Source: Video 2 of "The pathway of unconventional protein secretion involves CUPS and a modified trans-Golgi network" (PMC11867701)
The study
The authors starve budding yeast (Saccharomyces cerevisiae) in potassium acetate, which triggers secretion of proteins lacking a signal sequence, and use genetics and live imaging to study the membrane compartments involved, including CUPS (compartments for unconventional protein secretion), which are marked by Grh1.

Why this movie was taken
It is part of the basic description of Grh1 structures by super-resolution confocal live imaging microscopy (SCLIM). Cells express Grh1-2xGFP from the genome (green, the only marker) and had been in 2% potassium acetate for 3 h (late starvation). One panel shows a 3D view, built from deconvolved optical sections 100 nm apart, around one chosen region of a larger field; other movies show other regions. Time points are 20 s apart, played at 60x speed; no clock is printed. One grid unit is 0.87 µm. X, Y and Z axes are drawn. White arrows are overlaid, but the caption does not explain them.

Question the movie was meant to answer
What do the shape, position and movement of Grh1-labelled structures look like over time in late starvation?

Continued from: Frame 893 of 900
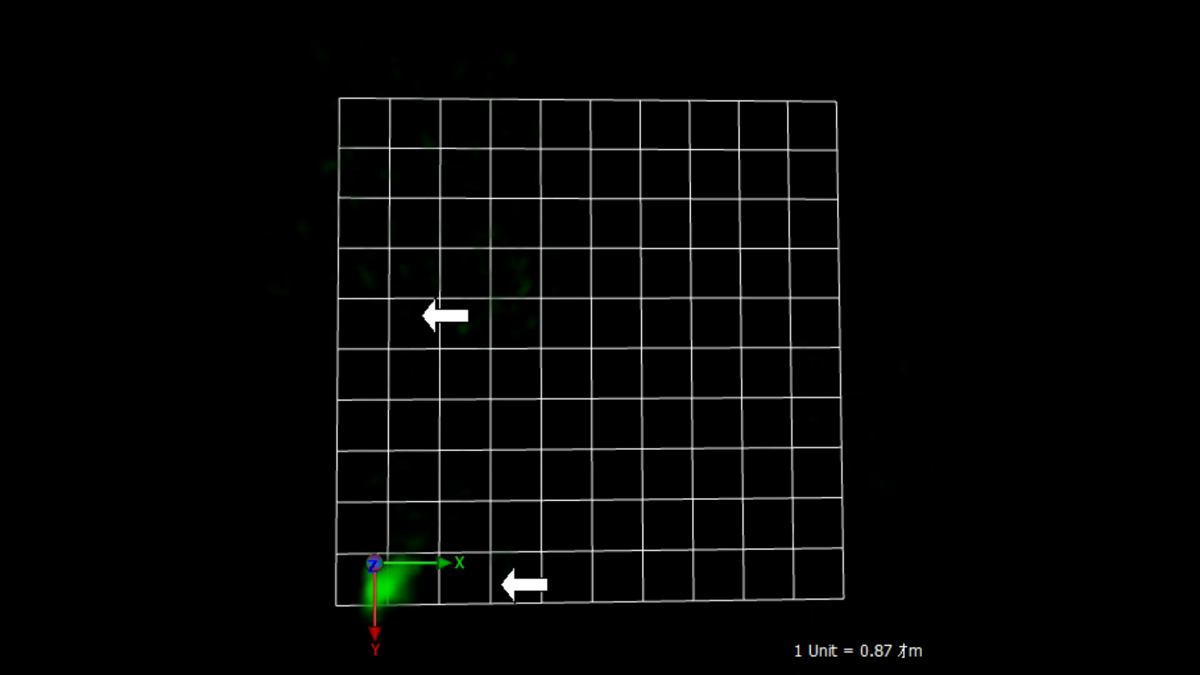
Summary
Grh1 is the yeast GRASP-family protein. In other work, starvation gathers it into CUPS, compartments linked to export of proteins lacking a signal sequence. Here it marks membranes, not cargo or secretion. With 20 s per time point, the 91 time points cover about 30 min after 3 h of starvation.

At the start, four main Grh1 bodies were already present, and they differed strongly in mobility. The upper left one stayed within about 0.25 µm until 23.3 min, reshaping continually. The lower left one alternated phases: excursions of up to 1 µm until 8 min, then 11 min within about 0.25 µm, then a 1.5 µm jump at 19.3 min and renewed wandering. The right-hand bodies roamed over about 3 by 4 µm, often 1 µm or more per step, as a pair 0.7–3.8 µm apart until 9 min and mostly as a single body later. A dim spot beside the lower left body recurred within about 0.2 µm of one place from the first minute to 28 min.

At about 24 min both left-hand bodies shifted together. The upper one then flickered and was last clear at 26.7 min, and the right-hand signal was last seen near 29 min. By 30 min only the lower left body remained clear, within about 0.2 µm of its 7.6 min position, so it wanders in a limited region. The others probably left the imaged depth, though bleaching or Grh1 dispersal is possible.

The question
The movie answers partly. Shape is the clearest: Grh1 bodies are 0.5–1 µm, pliable and irregular, changing between compact, cupped, ring-like and armed forms within 20 s (frames 91, 229, 655), while the lower left core stays in one piece throughout. Movement falls into two kinds: the left-hand bodies, to which the arrows point, usually shift only 0.1–0.2 µm per step, whereas the right-hand signal, if one body, shifts about 1 µm. Another late-starvation movie of this study also shows slowly drifting arrowed bodies beside roaming ones. Position is relative only: without cell outlines or organelle markers, place cannot be assigned to ER, vacuole or cell surface. No fusion, budding or scission was resolved, and right-hand identities were uncertain, because their steps are as long as the distances between them. The interval and depth limits leave these points open.

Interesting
1. The lower left compartment extends its fringe on the same side (frames 229, 655, 803), whichever way the core moves: where a direction could be measured, it lay within 45° of one diagonal in about nine of ten time points. The membrane may be polarised or loosely tethered. Confident of the pattern, unsure of the cause. Test: image Grh1 with ER, vacuole and plasma membrane markers, faster.

2. Grh1 bodies briefly show dim centres or rings 0.5–0.6 µm across (frames 81, 249, 645). This could mean cups or curved sacs; by electron tomography, starved cells have Grh1 vesicles and tubules, partly engulfed by a saccule (PMC4868542). Low to moderate confidence, since orientation and deconvolution could mimic it. Test: correlative electron tomography of bodies imaged live.

3. The lower left compartment jumps 0.7–1.5 µm while both its upper neighbour (until 24 min) and the small recurring spot keep their places. If they share a cell, movement inside that cell is likelier than cell rolling, for example by cytoskeletal transport or organelle movement. Confident of the jumps, not of their source. Test: immobilise cells, add a cell-wall reference, and compare latrunculin and nocodazole treatments.

